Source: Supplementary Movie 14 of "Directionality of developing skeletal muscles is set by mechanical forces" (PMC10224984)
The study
The authors film facial muscle and cartilage forming in living, anaesthetised zebrafish embryos, and disturb cartilage with sox9a/sox9b guide RNAs (CRISPR) or a runx2b morpholino, to ask how muscle cells become oriented.

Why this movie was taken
It follows individual muscle precursor cells, including dividing ones, in the adductor mandibulae (am) muscle of control and cartilage-reduced embryos. Greyscale, light-sheet microscopy; bright cells are labelled muscle cells, probably DsRed switched on by a tbx1-driven Cre (reporter not stated for this movie). The opening frame is labelled control, with anterior left and posterior right; the yellow dashed line probably marks, as in the matching figure, the long axis of a myofibril near the dividing cells. Other conditions probably follow one after another; the last frame supplied has no label, so its condition is unsure. The matching figure uses 3 µm oblique slices. No clock or scale bar is visible in the supplied frames, and the frame interval is not stated.

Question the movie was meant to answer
How are cell divisions oriented in this muscle, and what do the daughter cells do afterwards, with and without normal cartilage?

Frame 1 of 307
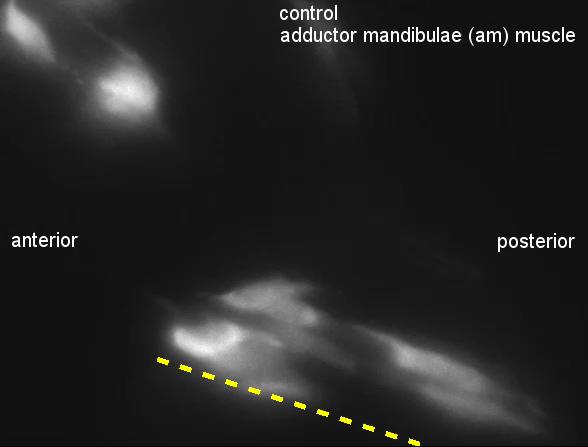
The adductor mandibulae, the jaw-closing muscle, is being assembled here from precursors of head mesoderm. From other work, such precursors divide, leave the cell cycle, elongate and fuse into multinucleated fibres that will pull between the upper-jaw cartilage and Meckel's cartilage. The cartilage, made by neural crest cells, carries no label here, so its influence must be read from muscle-cell behaviour. A precursor's mitotic spindle sets where its daughters are placed, so divisions along the fibre axis could extend the muscle lengthwise, while oblique ones would require daughters to reorient. The experiment tests whether normal cartilage is needed for that orientation.

In this control embryo the muscle already has a direction. Its posterior cells are slender and tapered, lying nearly parallel to the marked axis, probably that of a nearby myofibril. The anterior cells are less uniform: one is short, bright and crescent-shaped, and its neighbour is broad with pointed ends, so they are probably less differentiated. Farther off, a spindle-shaped cell and a rounder one lie on a steeper slant, perhaps belonging to another muscle group. No cell shows a cleavage furrow or a clear daughter pair. Rounding can precede mitosis, but a single thin slice could also cut an elongated cell end-on, so no division can be assigned yet.

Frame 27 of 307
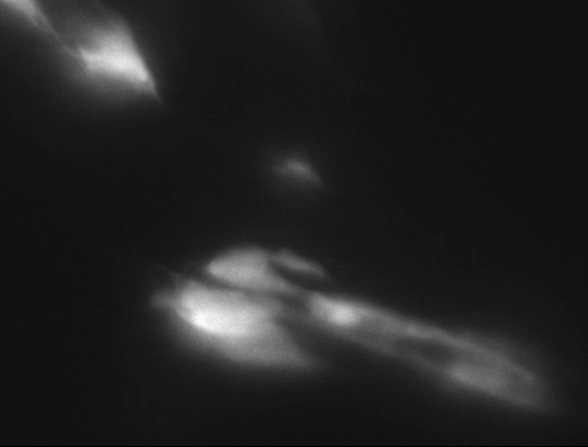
The precursor the authors mark, the broad cell on the muscle's outer edge, is drawing itself in, possibly in preparation for division. After an initial hold on a still image, it loses its fine anterior point and becomes a compact, blunt oval, still tilted roughly along the muscle's axis. Cells entering mitosis typically raise cortical tension and loosen adhesions, which would produce this change, but a retracting or migrating cell could look similar. A slim piece behind it, at first continuous with its upper posterior tip, is now set apart by a dark gap. Being far smaller than the oval, it is more likely a neighbour or a process partly out of the slice than a daughter, so no division is established.

The posterior cells keep their lengthwise alignment, so the muscle's direction persists while this precursor changes shape. The anterior crescent now looks broad and full, suggesting its earlier outline depended partly on the slice.

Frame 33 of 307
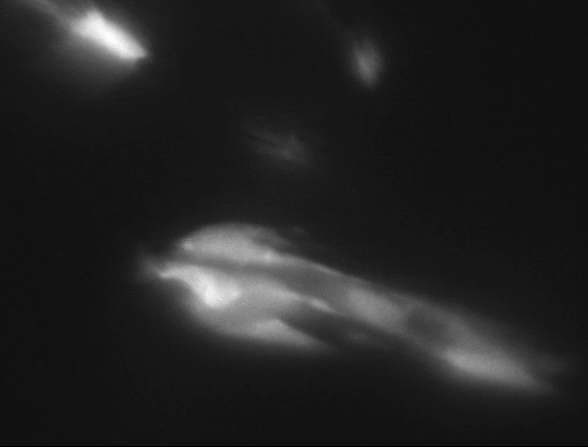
The marked outer precursor is extending again rather than dividing: it puts out a posterior process along the muscle's axis. Its posterior end first forks, then the outer branch shrinks and fades while the inner one lengthens into a fine tip beside the neighbouring fibre. This probably reflects protrusions being tested, with the one along the fibre stabilised by adhesion, although a branch could also leave the thin slice. Because the slim piece rejoined the oval, it was more likely this cell's own process than a neighbour, and the earlier compaction now looks more like protrusion turnover than preparation for mitosis.

The broad anterior mass resolves into several overlapping profiles: a bright cell that becomes compact with a thin anterior tail, and dimmer ones tapering posteriorly. No furrow precedes this, so the cells were probably already stacked there and are spreading apart or shifting through the slice. The posterior fibres keep their direction, a possible guide for these less organised cells.

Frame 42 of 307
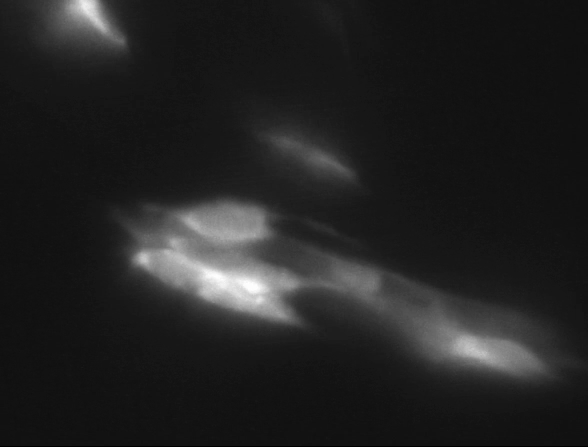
The marked outer precursor withdraws its posterior processes and rounds up, making preparation for division plausible again, so my last note discounted mitosis too readily. The cell first keeps testing protrusions: its outer branch reappears and the inner one stretches along the neighbouring fibre. Both then lose their visible connection to the body quite abruptly, leaving a smooth, blunt-ended oval and a faint fragment behind it. Loosened adhesion and a contracting actomyosin cortex would produce this. However, neighbouring cells enter and leave the slice at about the same time, so a small change of depth could also have removed the processes. No furrow or daughter pair is visible.

On the opposite side of the muscle, the compact anterior cell broadens and extends posteriorly, and the overlapping profiles there become a brighter, lengthwise band. These cells are probably elongating or packing together along the fibre axis; their merged outlines do not show fusion. The posterior fibres keep their direction throughout.

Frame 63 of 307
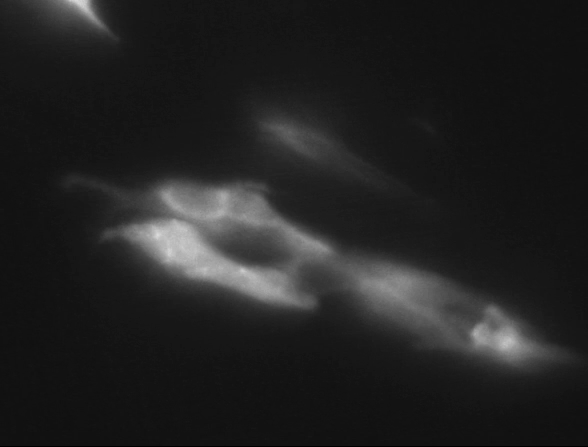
The marked outer precursor divides, and its daughters come to lie nearly along the muscle, so the rounding that was uncertain in the last note was entry into mitosis. It becomes a smooth sphere, as expected when a stiffened cortex and weakened adhesions make room for the spindle, then lengthens slightly. In the next frame a furrow indents it on both sides, leaving two rounded lobes joined at a bright, transverse boundary. The line between the lobes runs within about 20-25 degrees of the marked axis and of the neighbouring fibres, so this is a lengthwise division, though not an exactly parallel one.

The daughters respread quickly. Within a frame or two of the furrow, the posterior one has a tapering process along the fibres, with small bumps on its outer edge, perhaps blebs left from cytokinesis. A thin process lies anterior to the pair, but it was already there while the mother was round, so it may belong to a neighbour. Little reorientation is needed.

A dark gap opens beneath the pair, probably as cells shift or leave the slice. Far posteriorly, a fibre-aligned cell becomes compact and ring-like, possibly vacuolated or dying, but its fate is unclear.

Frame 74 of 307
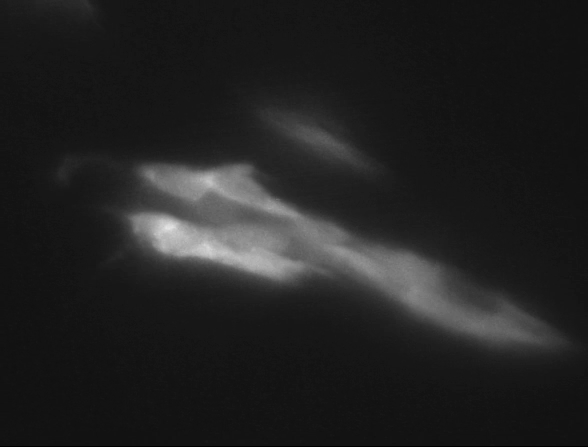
The daughters are settling into the muscle end to end, each tapering along its axis, as a lengthwise division would allow. Their bright boundary blurs for a while and then returns as a narrow contact, so they more likely overlapped or shifted in depth than fused back together. The posterior daughter now has a slender process running along the neighbouring fibres, probably guided by adhesion to them.

Dimmer cells fill much of the gap beneath the pair, while the bright cell across it keeps its lengthwise shape as its posterior tip repeatedly forks, extends and blunts. This suggests continued probing for contacts, though depth shifts contribute.

At the posterior end, the ring-like body condenses, brightens, then shrinks toward the muscle tip and vanishes. Death and clearance is a plausible reading, but it could have left the slice. The surrounding fibres stay tapered and aligned, so its loss does not disrupt the muscle's direction.

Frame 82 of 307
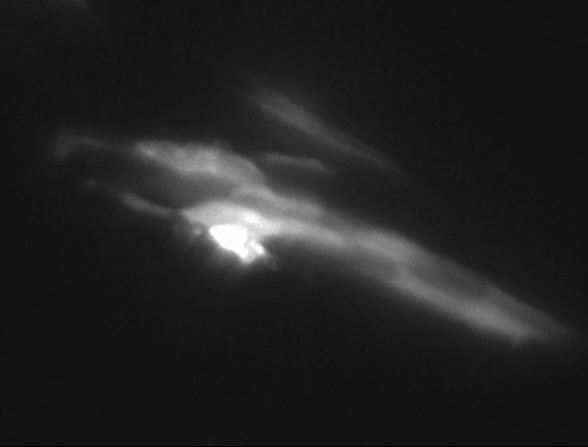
The bright cell across the muscle from the daughter pair is collapsing, most plausibly dying. Until now a long, tapered cell, it breaks into intensely bright lumps, then draws in, chiefly from its anterior side while its posterior tip retreats little, to a compact, knobbly mass with small bodies at its edge. Apoptotic cells contract their actomyosin and bleb, concentrating the cytoplasmic label. Mitotic rounding would normally give a smoother sphere, as it did in the marked precursor, and the fine radiating threads, resembling retraction fibres, occur in either case. A brighter cell moving into the slice could also contribute. A speck just beyond its posterior tip, perhaps a shed fragment, later disappears.

Beside it, an adjoining cell stays smooth and keeps a thin anterior process, so the damage looks confined to one cell. The daughters also remain in line: the posterior one withdraws its blunt outer projection and becomes sleeker, while their bright contact persists and then blurs, which does not establish fusion. The posterior fibres keep their direction, so the muscle's alignment does not depend on the collapsing cell.

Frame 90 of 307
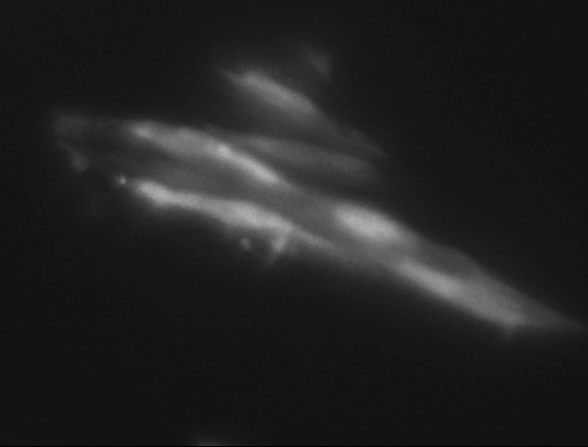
The collapsed cell breaks up, and its smooth neighbour takes over the inner edge of the muscle as a long, fibre-aligned cell. The intense label drops almost at once to a few bright lumps. The broad, arched outline of the neighbour persists through this loss, with lumps along its free edge, and it then lengthens: it first forms two thicker regions joined by a narrow neck, and within a few frames a single slender band that tapers posteriorly. This fits death and fragmentation of one cell beside an intact one better than mitosis, since no smooth sphere or furrow appears. The small bodies left at both ends of the band are probably fragments, though retracting protrusions could look similar, and part of the bright mass may have left the slice.

The earlier daughter pair narrows into a continuous, lengthwise profile, consistent with elongation, although their lost boundary does not establish fusion. Farther posteriorly, a broad bright region resolves into an oval and a slimmer cell offset along the fibres. Several dim profiles appear at the same time, so these cells probably shifted into the slice rather than divided.

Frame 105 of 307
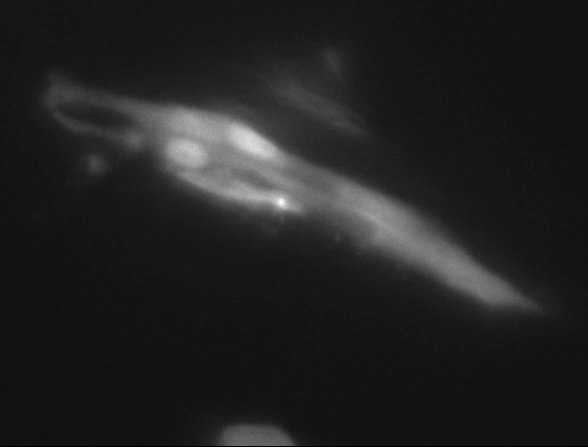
The muscle is packing into a more compact bundle as the gap between the daughter pair and the cell across it closes. A dim profile in that gap gradually brightens into a smooth oval beside a second oval at the posterior end of the former daughter pair. These could be short precursors or label-rich nuclei; with no furrow, and with tissue drifting through the slice, I would not call them new daughters or evidence of fusion.

The cell across from the pair carries a bright bead at its anterior end, which parts from it, lies beside a second small lump and then disappears. The cell then becomes a thin strip, and an intense spot appears successively farther back along it until it reaches the posterior tip. A remnant of the collapsed cell, engulfed or dragged along the surface, would behave like this, as would blebs or a moving vesicle; the frames do not separate these. The strip itself stays whole.

At the anterior end, two slender processes come to enclose an unlabelled space, perhaps cells extending around an unlabelled neighbour. The posterior cells merge optically into one tapered bundle, so their shared direction survives this rearrangement.

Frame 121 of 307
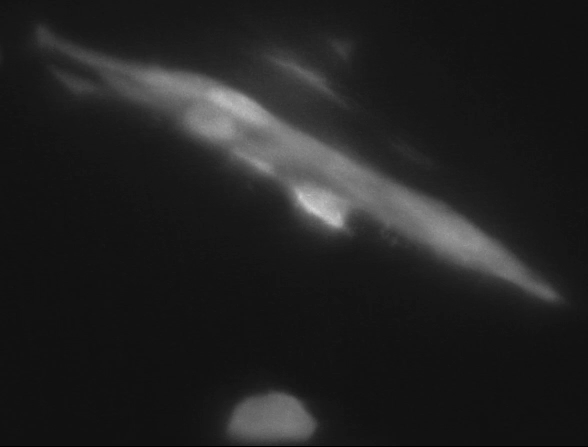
The bright cell on the muscle's inner edge appears to be migrating posteriorly along the fibres. It first stretches along the bundle, then pulls in its anterior end, thickens beside a bright, fibre-aligned streak and settles farther posteriorly as a compact wedge. Measured against the oval in the bundle, it shifts by about one length of its own stretched form, so this is movement past its neighbours and not only tissue drift. Extension followed by rear retraction suggests that it grips the fibres ahead, releases its anterior contacts and contracts forward, although a different cell entering the slice could mimic some of this shift. The intense spot first passes onto the neighbouring fibre; another appears inside the wedge later, and neither can be identified.

The muscle around it becomes a longer-looking, smoother bundle, with continuous signal tapering toward both ends. The oval nearer the former daughters stays elongated along the axis, while its neighbour flattens and then broadens, with no furrow. Anteriorly, the two processes no longer enclose the unlabelled space, so that enclosure was temporary or depended on slice depth. The muscle's direction thus persists while one cell changes position along it.

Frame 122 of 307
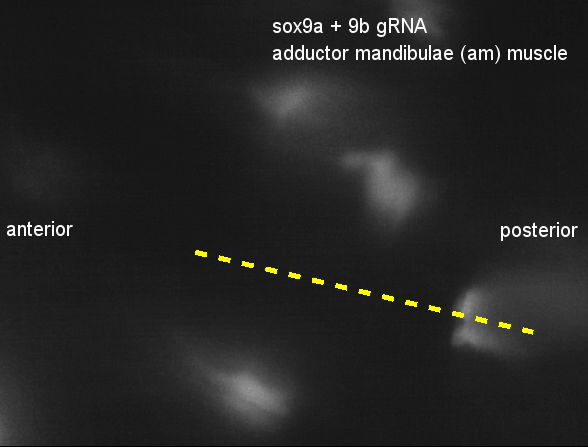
The movie now moves to a different embryo, injected with sox9a and sox9b guide RNAs, so the loss of the compact bundle is a change of sample and not a muscle coming apart. From other work, Sox9 drives neural crest cells to become cartilage. Reducing it should deprive this muscle of its normal skeletal neighbour, although the guides act in every cell and a direct effect on muscle is not excluded.

In this slice the labelled cells are scattered and show no common direction. One is blocky with a short, bent process, another is roughly triangular, and a third tapers but tilts more steeply than the marked axis. At that axis's posterior end, a cell shows a notched anterior edge, perhaps two short protrusions. Such shapes fit precursors lacking a shared guidance or tension cue, but a younger stage, fewer labelled cells or a different depth could look similar. No division is visible yet.

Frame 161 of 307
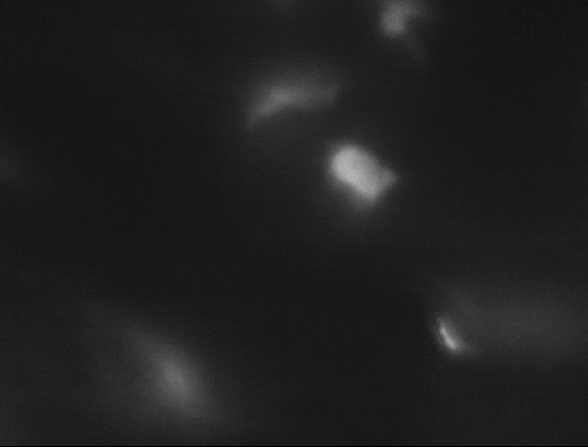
The precursor the authors mark, the blocky cell with the bent process, is drawing itself into a compact body, probably rounding up for division. After the opening hold on a still image, it loses its bent process, briefly narrows at the middle, then gathers into one bright, smooth-edged oval with a short posterior point. Because the waist disappears and one body remains, it was a passing shape change rather than a cleavage furrow. Cortical contraction and weakened adhesion would explain the compaction, and a thicker cell gives stronger signal, though movement into the slice could add to it. The oval tilts more steeply than the marked axis, but this does not yet reveal its spindle direction.

Its outer neighbour spreads into an arched crescent, while the cell at the axis's posterior end briefly shows bright folds and a process, then shrinks to a sliver, by retraction or leaving the slice. The inner cell blurs as it shifts anteriorly, so depth is changing there. The cells remain separate, with no shared alignment emerging.

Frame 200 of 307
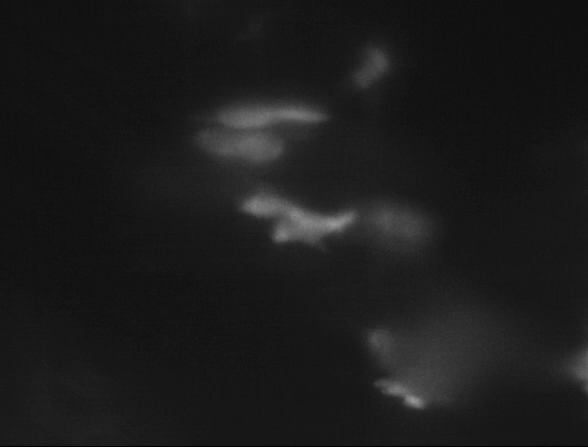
The marked precursor in the sox9a/b-guide embryo divides, roughly along the marked axis. My last note called rounding too early: the oval first reopens, sending a thin anterior process and a blunter posterior lobe. It then withdraws both within a single frame to become the smooth, bright sphere the authors point to. Right after the hold on that sphere, two similar round daughters lie touching at a narrow, furrowed waist, one anterior and one posterior. The line between them is within about 10 degrees of the marked axis, at least as close as in the control division. Rounding, cleavage and a lengthwise division plane therefore do not fail in this cell with the cartilage program targeted.

The daughters respread without separating. Each becomes oblong, the posterior one puts out a fine posterior process, and the anterior one begins to overlap it, so that the pair looks like one branched profile with a blurred body just beyond. What differs from the control is the setting: no fibres lie alongside to receive them.

The broad outer neighbour gives way to two slender cells side by side, perhaps its daughters or cells sliding into the slice. A lumpy posterior cell appears transiently, its fate unclear. The cells still form no compact bundle.

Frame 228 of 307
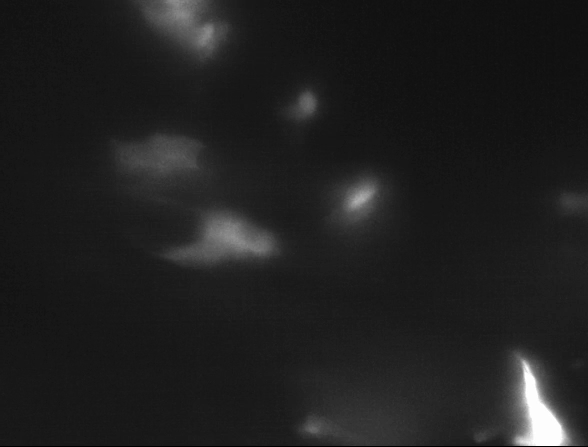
The two daughters in the sox9a/b-guide embryo stay in contact but keep changing arrangement. From end to end, the anterior one slides over its sister until they lie side by side across the axis. They then slip back into line, the axis between them again close to the marked one, with a sharp notch between a smaller anterior and a slightly larger posterior cell, before overlapping once more as a wedge with a long anterior process. A roughly lengthwise division thus did not by itself fix the daughters' positions. Unlike the control pair, they have not settled beside aligned neighbours, perhaps because fibres or another stable directional cue are missing.

The two slender outer cells blur into one broad, ragged profile as the inner one fades, which points to loss from the slice rather than fusion. All these cells drift anteriorly together, so this is tissue movement, not individual migration. The same drift brings in an intensely labelled, tapered posterior cell at a steep angle; its brief beading does not persist, so it is not evidence of death. The labelled cells remain scattered without a common direction.

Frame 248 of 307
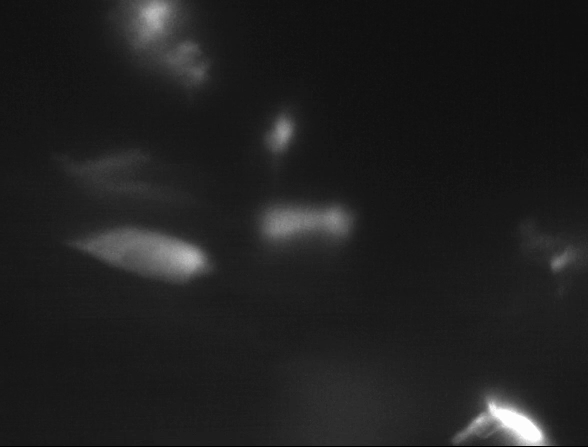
The marked precursor's lineage in the sox9a/b-guide embryo now shows that these cells can still elongate with their cartilage-forming program targeted. The wedge stretches into a long, thin profile, withdraws its ends, with a bright spot briefly at the anterior one, and thickens into a smooth, tapered spindle lying within a few degrees of the marked axis. Protrusion followed by cortical contraction would do this. No notch remains, so the two daughters may now be packed along each other or one may have left the slice; the frames do not show fusion.

The body just behind is probably a third cell rather than a sister, because it was already present when both daughters could be seen apart. It sends a process forward, almost meeting the wedge's tip, then broadens and becomes a two-lobed bar lying lengthwise. The waist could be early cleavage, but with no clear rounding and a blurred outline, reshaping or overlap is as likely.

The outer cells fade to two faint streaks. Several profiles now run roughly lengthwise, but the steep posterior cell bends into two arms, so local alignment is appearing without a compact bundle.

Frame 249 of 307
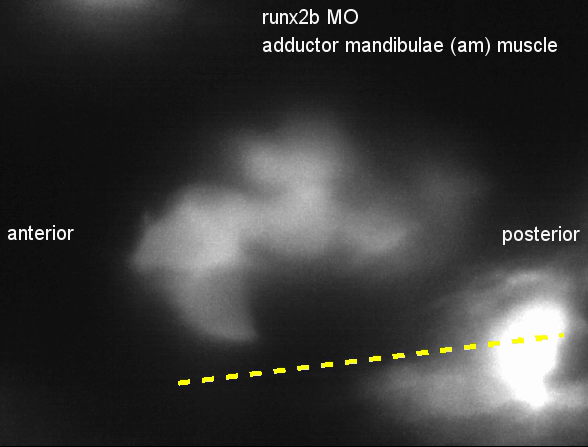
The movie now turns to a third embryo, injected with a runx2b morpholino, so the spindle-shaped cell and two-lobed bar have not changed into these cells. In zebrafish, Runx2b is a regulator of chondrocyte maturation that is switched on in head cartilage condensations, and its expression there needs Sox9b (PMC3507947). The morpholino therefore probably impairs the same cartilage pathway at a later step. If muscle cells behave as in the sox9a/b-guide embryo, a shared cartilage cause becomes more likely than a side effect of either reagent, although morpholinos can also have off-target or delaying effects.

The anterior precursors are broad and irregular rather than spindle-shaped. One has a blunt, angular body and a curved, pointed extension running steeply across the marked axis; this could be a process or an overlapping cell. Behind it, blurred lobes merge into a cluster whose cell borders cannot be resolved. Faint signal does run lengthwise near the axis's posterior end, perhaps from a fibre, beside an intensely labelled compact body of unknown state. Some direction may therefore remain. No division is visible yet.

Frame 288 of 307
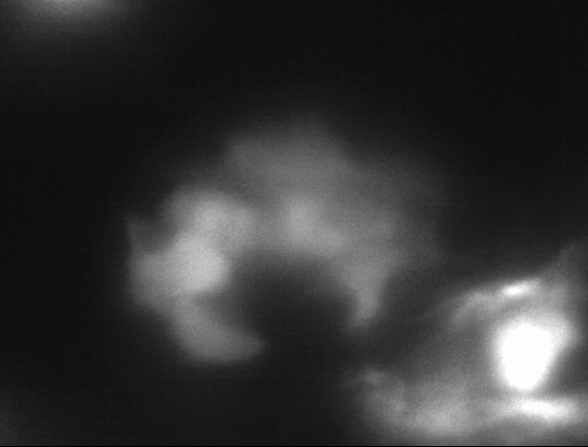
In the runx2b-morpholino embryo, the precursor the authors mark appears to be rounding up, probably for division. Over a few frames after the opening hold, the angular anterior body resolves into a rounded outer lobe bulging from a brighter inner one, and the authors point again at the outer lobe. In the two earlier embryos that second pointer marked the sphere just before cleavage, so the outer lobe is more likely the marked cell entering mitosis on top of a neighbour than one of two finished daughters. By the end the outer lobe has broadened a little, but no furrow crosses it, and the signal rises smoothly into the inner lobe with no gap between them. The blur hides cell borders, so daughters lying steeply across the axis are not excluded, but the division axis cannot be assigned.

The curved extension blunts and bends posteriorly, with an indentation now setting it off from the inner lobe, so it is more likely a separate cell than I suggested. Behind, the clustered cells spread into an arch and extend a tapered process inward, across the axis, so protrusion continues but lacks a shared direction. Lengthwise strands sharpen around the intense posterior body, perhaps fibres coming into the slice, which suggests that some alignment survives there.

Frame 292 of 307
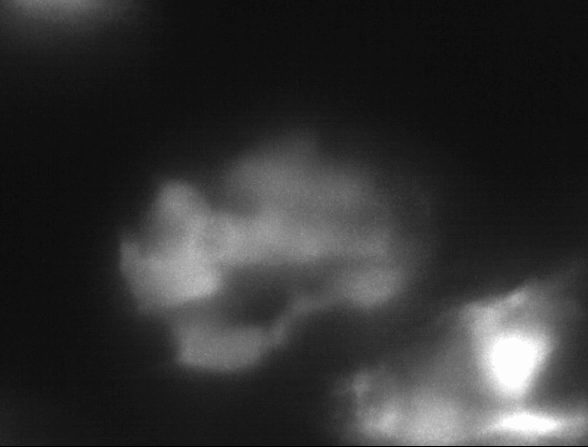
The anterior cells in the runx2b-morpholino embryo are making new contacts across the marked axis. From the posterior cluster a thin process appears, brightens and reaches the separate inner cell, so the labelled cells now enclose an unlabelled space. Actin-driven protrusion, perhaps stabilised by adhesion on contact, would explain this, though an existing bridge could be rising into the slice. The cluster's earlier inward point blunts into a rounded lobe nearby, so the cells keep remodelling without a shared direction.

The marked outer lobe dims at once, shifts anteriorly and becomes a small knob over the inner lobe, while a small profile becomes visible just posterior to it, merging with the cluster. The knob and this profile could be daughters, or the rounded cell may have left the slice and exposed neighbours; no furrow or clean border separates the alternatives, so its division axis stays open. The inner cell briefly parts from the lobes as a smooth oval before turning blocky; it is probably a neighbour, since it was already set apart earlier.

Posteriorly, the lengthwise strand over the intense body dims and tilts as that region shifts, more likely tissue drift than fibre loss.

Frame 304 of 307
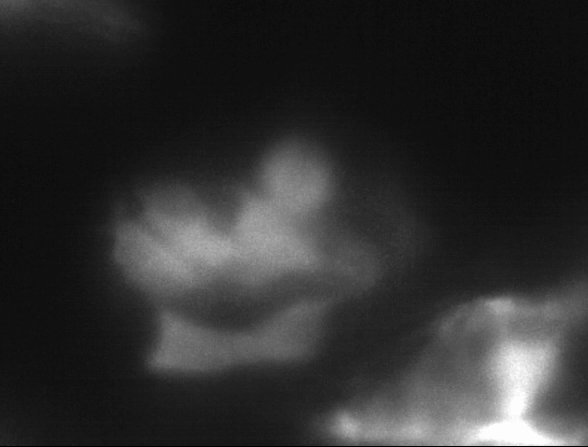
A second cell takes its place beside the inner cell in the runx2b-morpholino embryo, so my last note's "thin process" was probably the edge of this cell. The bridge thickens into a broad wedge, a dark cleft separates it from the inner cell, and then it lets go of the posterior cluster and shortens into a block. Protrusion followed by rear release and contraction would do this, though a cell rising into the slice could contribute. The inner cell dividing is less likely, because it never rounds. The pair ends roughly lengthwise, and its fading boundary does not show fusion. Local end-to-end packing may therefore persist without normal cartilage.

The outer part of the cluster gathers into a round knob on a neck pointing across the axis, possibly a cell rounding up, while its posterior part dims. The marked precursor's lobes split into several oblique, overlapping profiles, so its daughters cannot be followed and its division remains unproven. No shared direction spreads through the group.

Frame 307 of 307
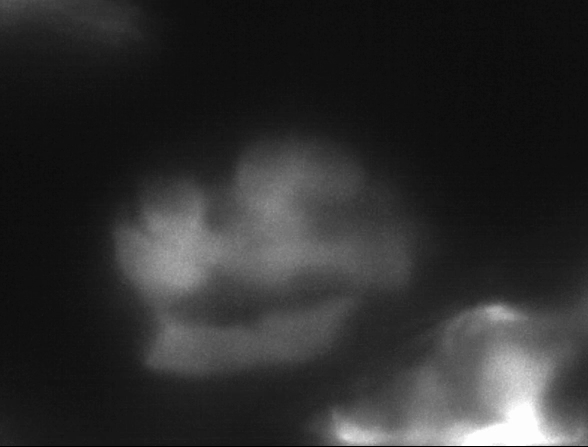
A cell in the outer cluster of the runx2b-morpholino embryo has probably divided, so the round knob in my last note is best read as a mitotic cell. Almost at once two smaller, rounded lobes flank the knob's former position, parted by a narrow cleft. They lie roughly along the muscle's length, so a lengthwise division is possible in this embryo too. The lobes then spread and blur into one arched cap, as respreading daughters might; this does not show fusion, and a neighbour rising into the slice could mimic the split.

The inner pair becomes a smooth, lengthwise band tapering posteriorly, by elongation or close packing, while a dim posterior extension lengthens alongside it. The marked precursor's oblique profiles gather into a blocky, notched mass, leaving its division unresolved. The movie therefore ends with local lengthwise order but no control-like compact bundle. In these few cells, poorer cartilage spares rounding, division and elongation, and the divisions that can be read are not clearly turned off the axis. What looks weaker is the packing of cells into one shared direction, though so few cells and embryos cannot prove it.

